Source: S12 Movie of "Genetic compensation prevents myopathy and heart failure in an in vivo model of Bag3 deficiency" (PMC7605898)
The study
Bag3 is a co-chaperone linked to heart and skeletal muscle disease in humans. The authors made a CRISPR/Cas9 zebrafish line with a 19-nucleotide deletion in exon 2 of bag3 (frameshift, premature stop codon). They examine heart and skeletal muscle in these embryos, alone or after morpholino knockdown of other genes.

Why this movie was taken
It belongs to the cardiac function tests. It shows a living homozygous bag3-/- embryo injected at the one-cell stage with a morpholino against upf1, a factor needed for nonsense-mediated mRNA decay. Single panel, transmitted light, no fluorescent marker; colours carry no label information. The view is a close-up of the heart region; no structure is labelled in the frames. Heart measurements in the paper were made at 72 hours post fertilization, so this is probably the stage, but it is not stated for the movie. Frame interval and scale are not given; there is no printed clock. Some of the 419 frames are repeats.

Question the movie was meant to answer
How does the heart contract in a bag3-/- embryo when upf1 is knocked down?

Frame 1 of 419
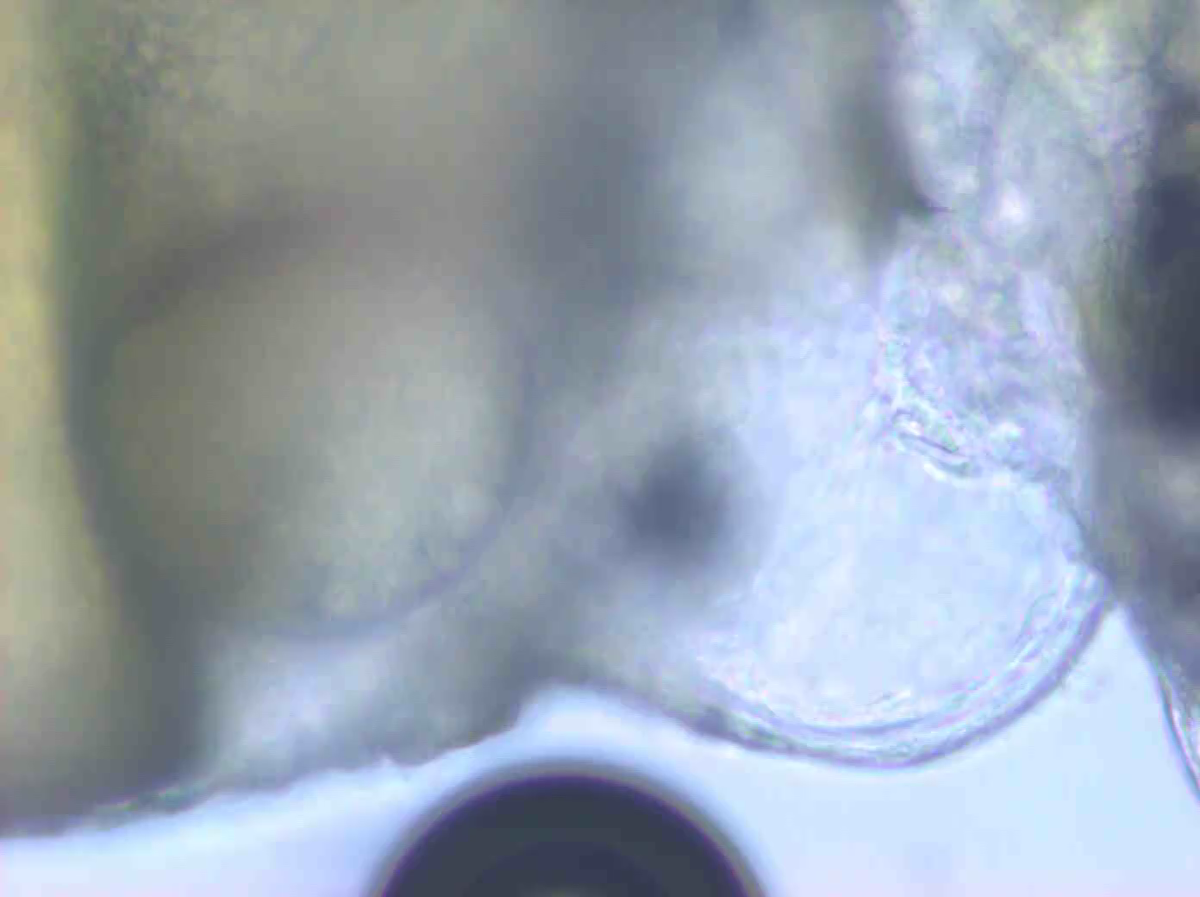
The embryonic zebrafish heart is a two-chambered pump: the atrium fills from the veins at the yolk and empties through the atrioventricular canal into the ventricle, which ejects toward the gills. Its thin myocardium shortens by sarcomere contraction, and Bag3, with Hsp70 and small heat-shock proteins, is known to help clear damaged sarcomeric proteins.

This embryo's bag3 mRNA carries a premature stop, making it a likely target of nonsense-mediated decay. In other zebrafish mutants, such decay can induce related genes that mask the loss. Knocking down upf1 asks whether decay protects this heart, although Upf1 loss could harm embryos on its own.

The heart lies between the head, with its large blurred eye, and the yolk. Ventrally, a thin body wall bulges around a clear, rounded space, with fine contours just inside it that are probably the pericardial lining or thin ventricular myocardium. The granular tissue above, with a short dark cleft at its edge, probably belongs to the heart, perhaps near the chamber junction. If the clear space is pericardial cavity, it holds considerable fluid, which would suggest edema; if it is chamber lumen, the ventricle is distended. One still cannot decide this, or the phase of the beat; the walls' motion should.

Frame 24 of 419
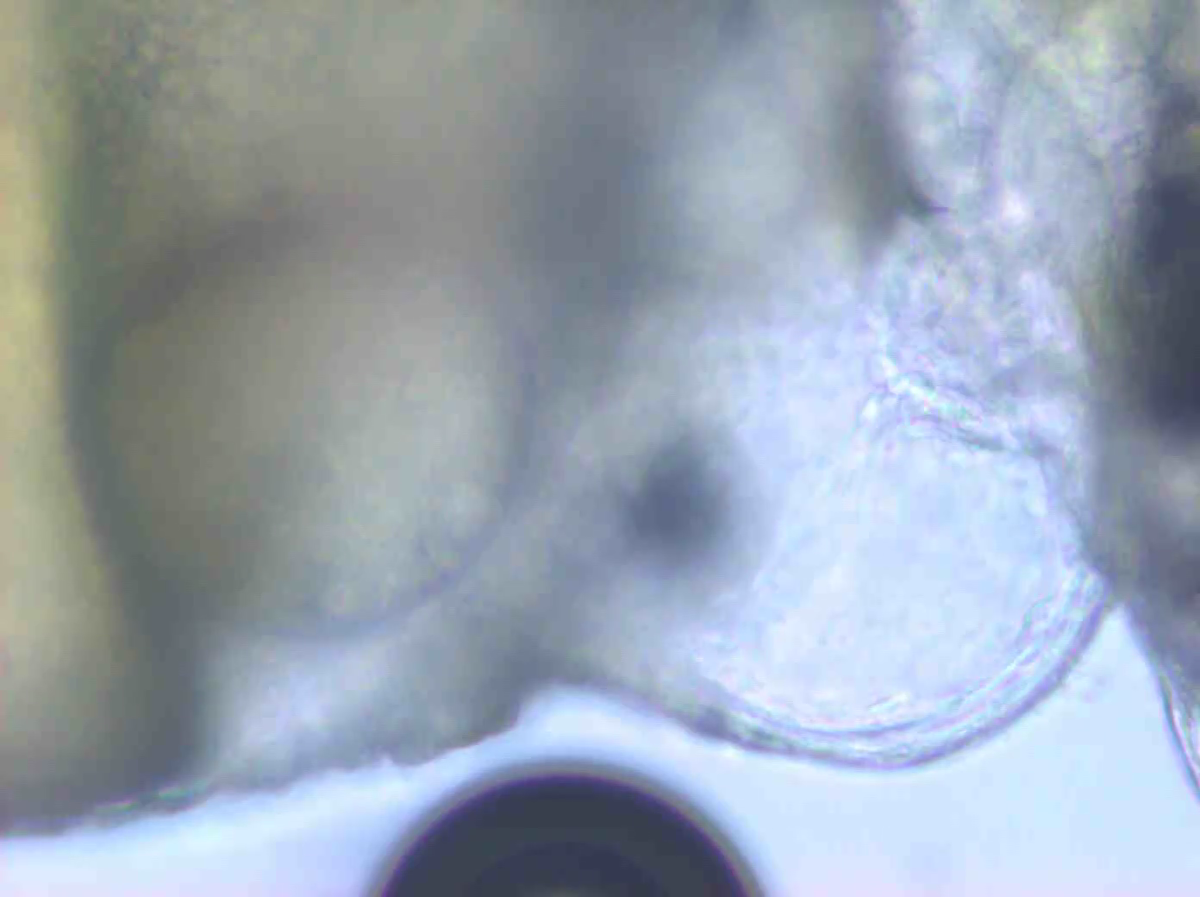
The heart is moving slowly through one part of its beat: the ventral margin of the granular tissue, which bears the dark cleft, draws dorsally and flattens in small steps, each a little weaker than the last. This could be one chamber, probably the ventricle, finishing its contraction as sarcomeres pull the wall inward. A movement that slows steadily could equally be passive, if a neighbouring chamber is filling and pushes this boundary dorsally.

The clear space below gains the room the granular tissue gives up, while the body wall around it edges very slightly outward. A filling thin-walled chamber would do this, and so would pericardial fluid moving into the vacated room, so edema and chamber lumen cannot yet be told apart. Fluid may collect in the pericardium when a weak pump raises venous pressure or when the lining leaks.

One partial movement cannot show weak contraction, and without a control neither bag3 nor upf1 loss can be blamed.

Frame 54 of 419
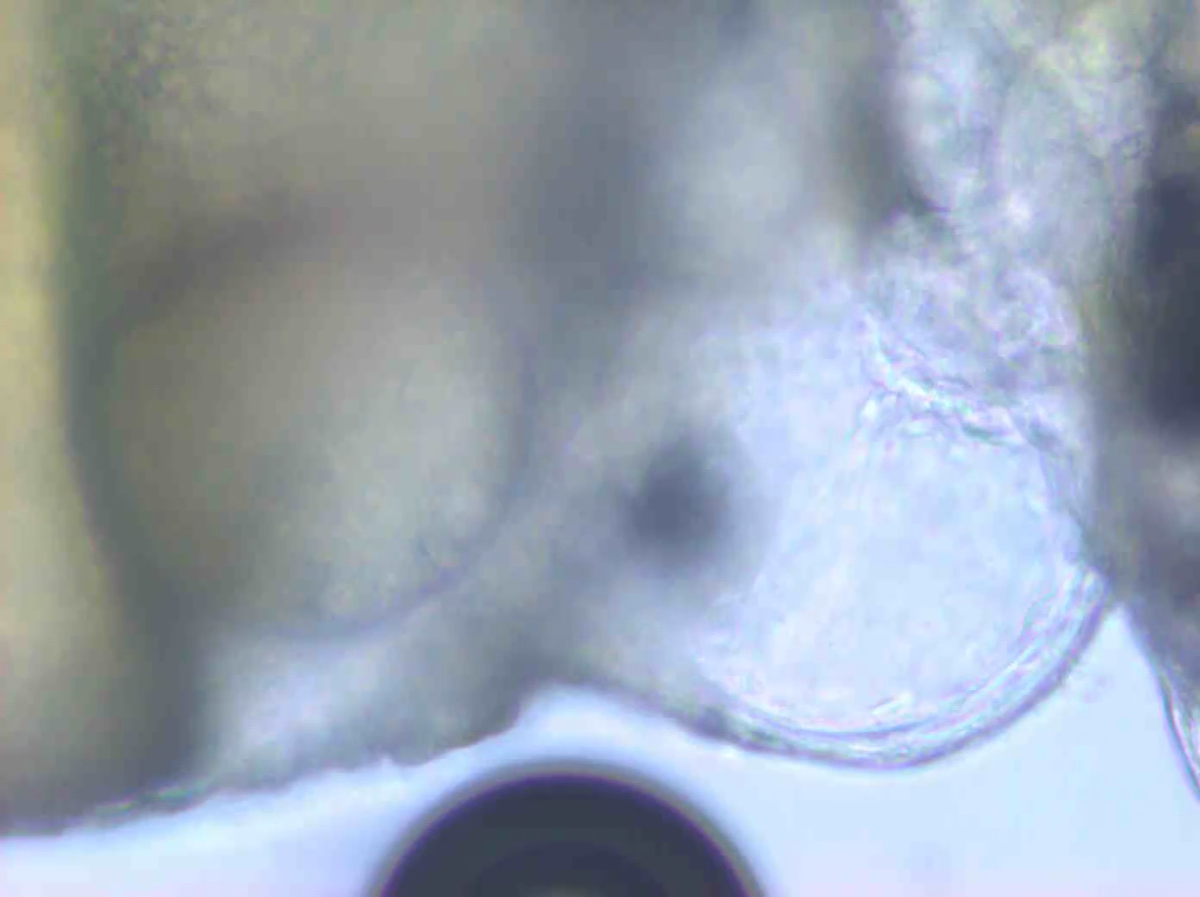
The heart's slow movement dies away: the granular chamber creeps a little further dorsally and toward the head in several small steps, its inner contours rearranging, until the margin almost stops. The margin does not descend again, so the granular chamber does not visibly refill here. In zebrafish larvae the ventricle fills largely when the atrium contracts (PMC8771564), so a ventricle staying small while the atrium slowly fills would look like this. A last phase of active shortening, with folded inner walls turning, is also possible.

The clear space enlarges slightly at the granular margin's expense and its outer wall does not move inward. That fits slow filling of a thin-walled chamber, though fluid outside the heart would also follow a retreating margin.

A zebrafish heart near this stage usually beats two to three times per second, but each picture is repeated for about eight frames, so the short pauses cannot be called slow rhythm or arrest. No complete beat or streaming blood cells can be made out, so pumping remains unmeasured.

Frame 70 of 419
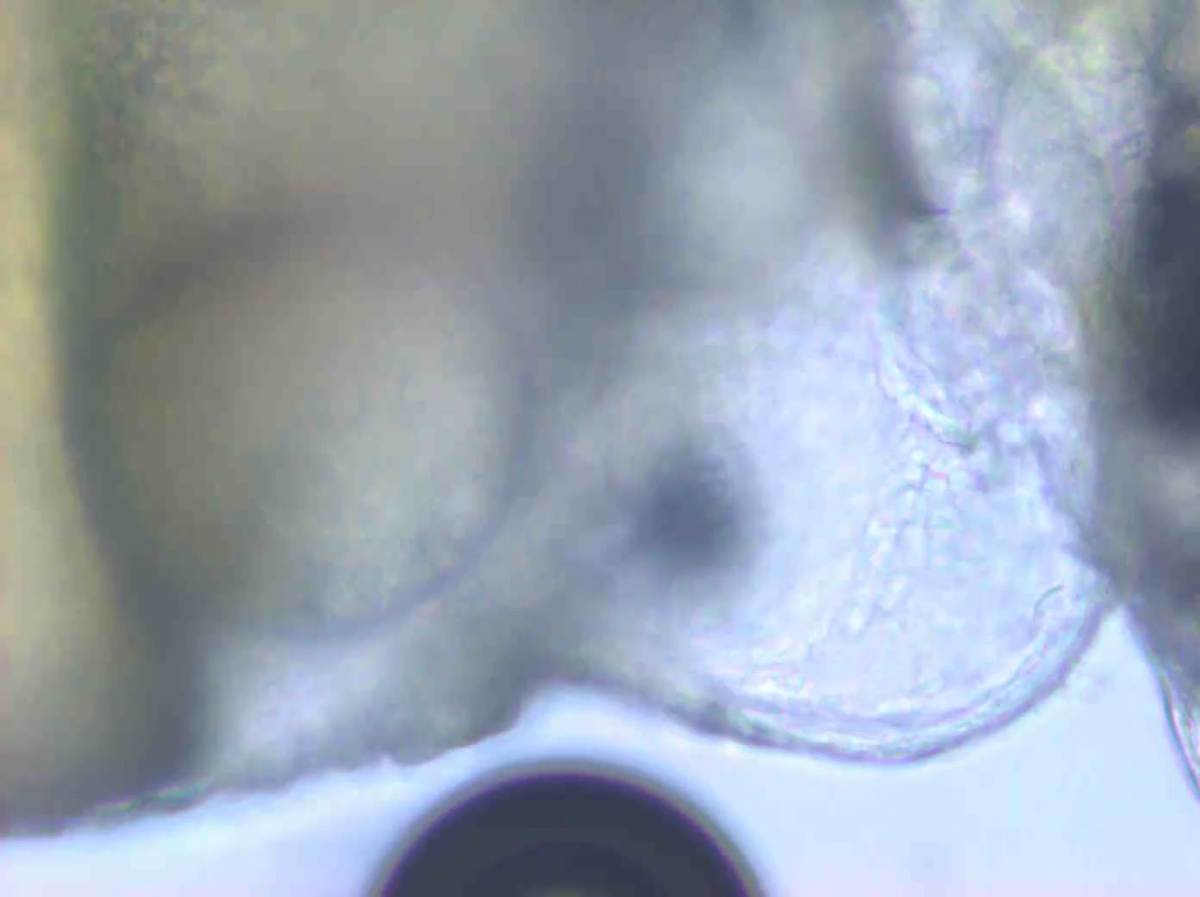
The heart makes its largest movement so far, and a thin wall starts it. The head-side contour of the clear space first shifts and wrinkles faintly while the granular margin holds nearly still. In the next picture this contour collapses toward the yolk in fine, beaded folds, and the granular tissue swings ventrally along the yolk side, its margin turning from oblique to steep.

A smooth dome that crumples, and that moves before its neighbour does, is probably a thin muscular chamber contracting. It ends at the granular margin above and reaches the yolk side, where veins enter, so it is probably the atrium. The granular chamber, then probably the ventricle, would be starting to fill as blood is pushed through the atrioventricular canal. A slack lining folding for another reason is less likely but not excluded.

Much of the clear space is therefore probably lumen, although the clear region outside the collapsing contour, toward the head, could be pericardial fluid. The body wall is drawn inward slightly, by about 2% of the clear space's depth.

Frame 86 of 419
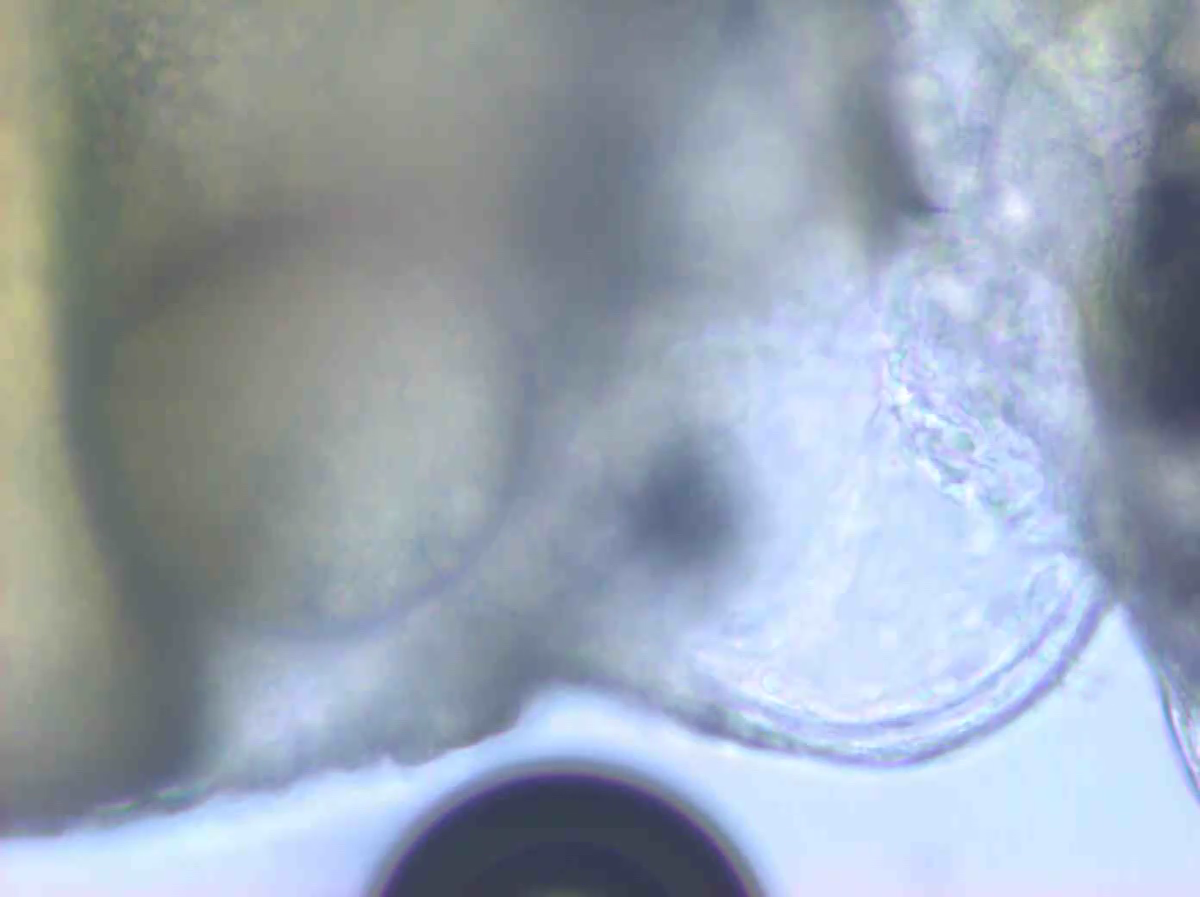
The contraction passes from the thin-walled chamber to the granular one. In the first step the granular tissue reaches furthest along the yolk and gathers into a thick, folded band, while the beaded wrinkles on the head side of the clear space fade. The inner ventral contours still stand off the body wall, which remains drawn in, so the thin-walled chamber, probably the atrium, is still small and the granular chamber, probably the ventricle, is near its fullest.

In the second step the granular band begins to pack dorsally. The clear space smooths, and the body wall moves part of the way back. This order, with one chamber emptying, its neighbour filling and then shortening, is what excitation crossing the atrioventricular canal would produce. The clear space may reopen because the atrium relaxes and refills, or because the retreating ventricle pulls its wall taut.

No blood cells can be followed between the chambers, so ejection is not shown. The short holds come from repeated frames.

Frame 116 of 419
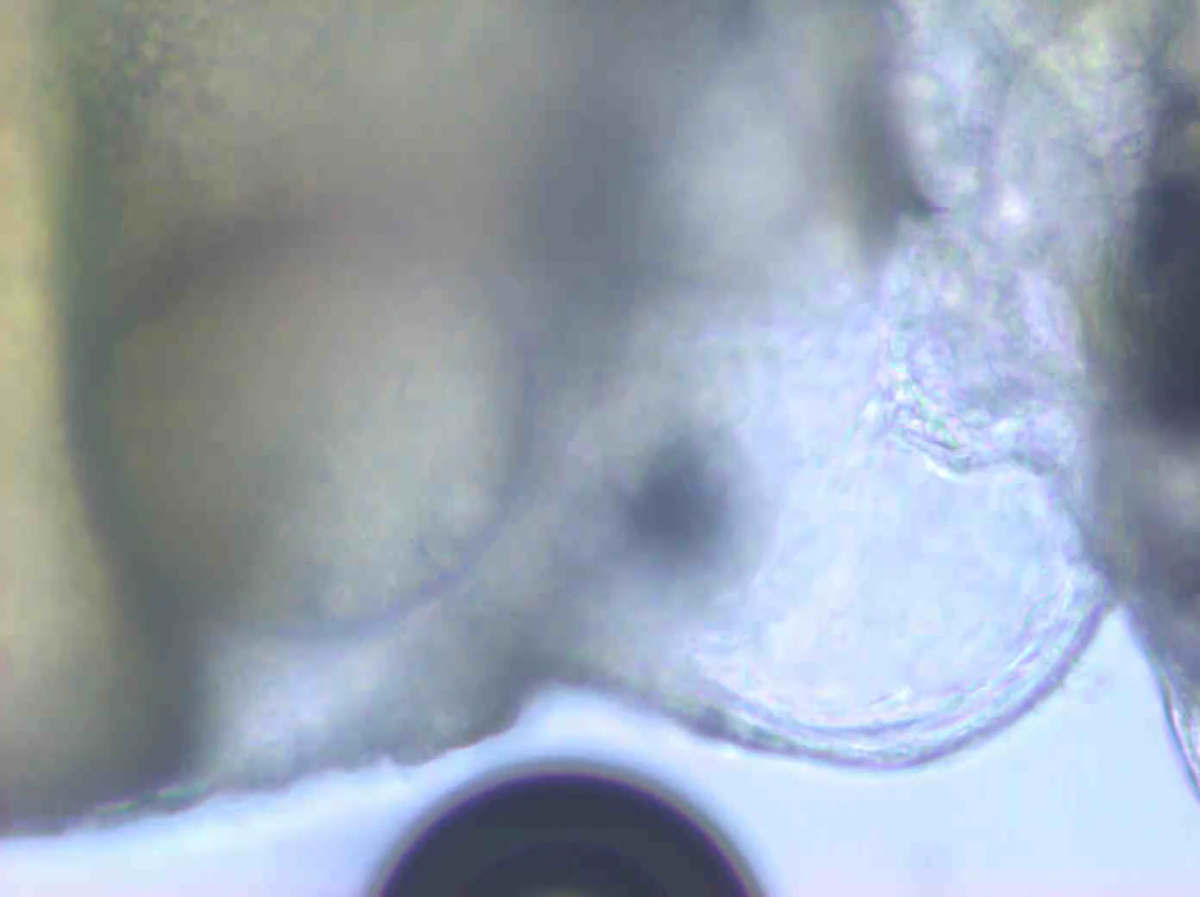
The granular chamber, probably the ventricle, shortens. Its folded band beside the yolk draws dorsally in one large step into a compact lobe with the dark cleft, and the next step is already smaller. The chamber now looks much as it did in the first frame, so the movie probably opened at this point of a beat, and one full cycle has passed.

The large first step is probably the main part of ventricular contraction, with cardiomyocytes shortening the wall against its nearly fixed head-side corner. As the lobe retracts, the clear space rounds out, its folds vanish and its inner ventral contours settle back against the body wall. That fits the thin-walled chamber, probably the atrium, relaxing and taking in blood from the veins, though its wall may also be stretched by the retreating ventricle.

Recurring wall motion argues against standstill, but without traceable blood cells or reliable timing, output and rate remain unknown.

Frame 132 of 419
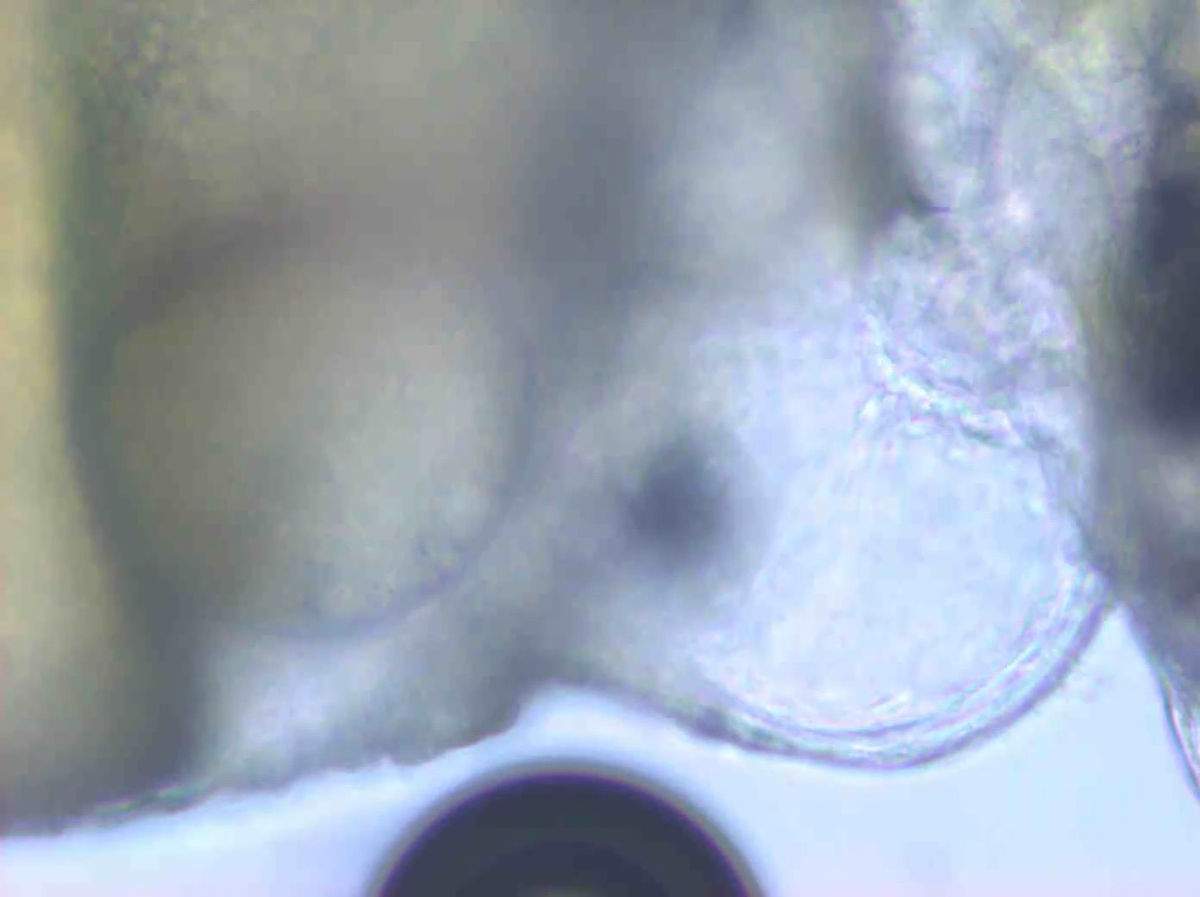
The granular chamber continues to give way dorsally, more slowly with each step. The lobe with the dark cleft flattens into a slanting, folded edge, and the inner folds rearrange while the margin moves less and less. This repeats the opening of the movie closely, so it belongs to a recurring beat and not to drift.

The fast part of this chamber's shortening is over. A movement that decelerates like this could be the tail of ventricular contraction, but slow filling of the thin-walled chamber below, probably the atrium, would also press the boundary dorsally. The clear space takes up the vacated room and the body wall edges slightly outward, which fits such filling, although displaced pericardial fluid could add to it.

Recurrence shows that the cardiomyocytes are excited and relax repeatedly. It does not show that blood is ejected.

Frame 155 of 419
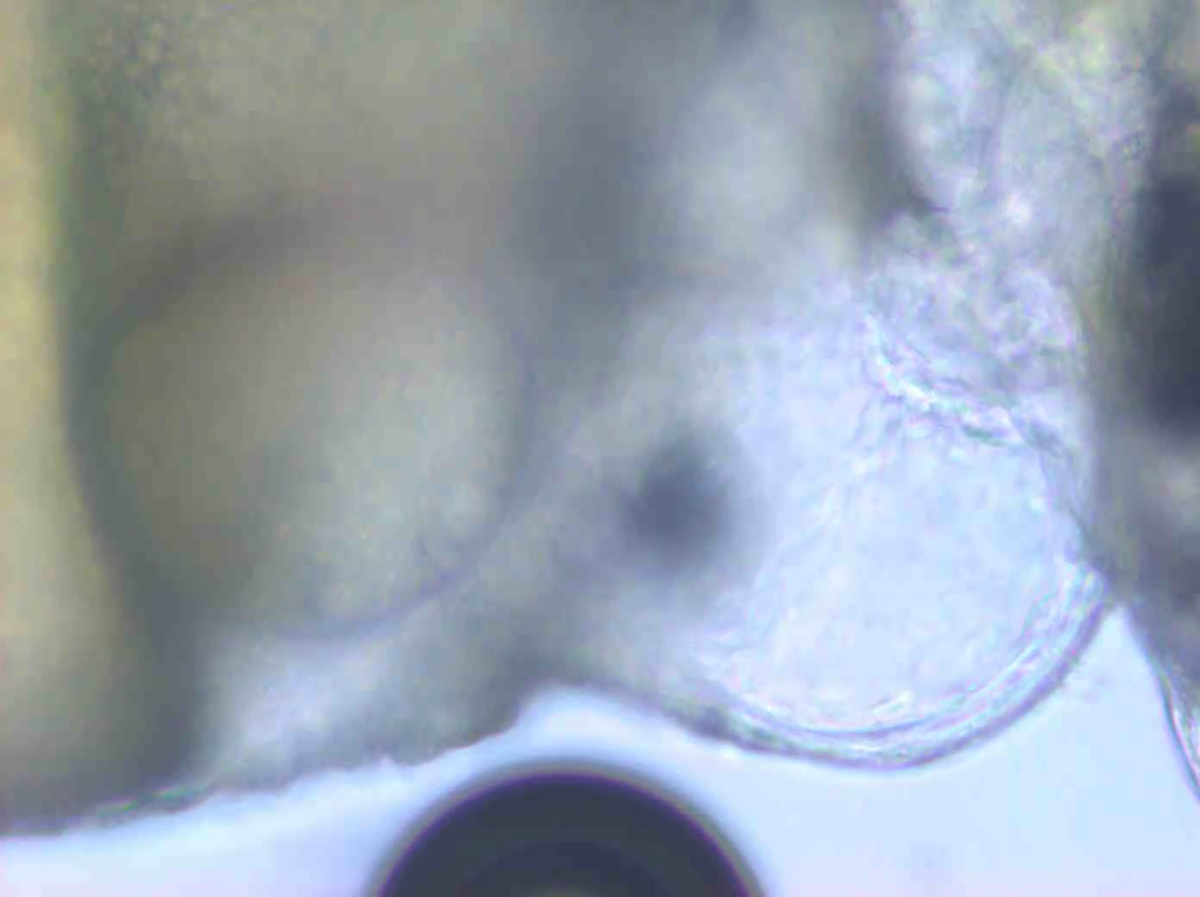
The heart comes to the end of its slow phase, and the thin wall on the head side of the clear space begins the next beat. After one last small rearrangement of the granular chamber, that contour alone shifts slightly toward the yolk and wrinkles finely along its length, while the granular chamber keeps its slanting, folded margin and the body wall stays put.

The same isolated movement came just before the earlier large swing, so it is a regular first event of the beat. A wall that moves while its neighbour holds still is hard to explain as passive dragging. It fits cardiomyocytes of a thin-walled atrium starting to shorten before excitation reaches the ventricle, delayed at the atrioventricular canal as in a healthy heart. A slack lining shifting with fluid could still look similar.

This is only the onset of a contraction, so its small size says nothing about strength.

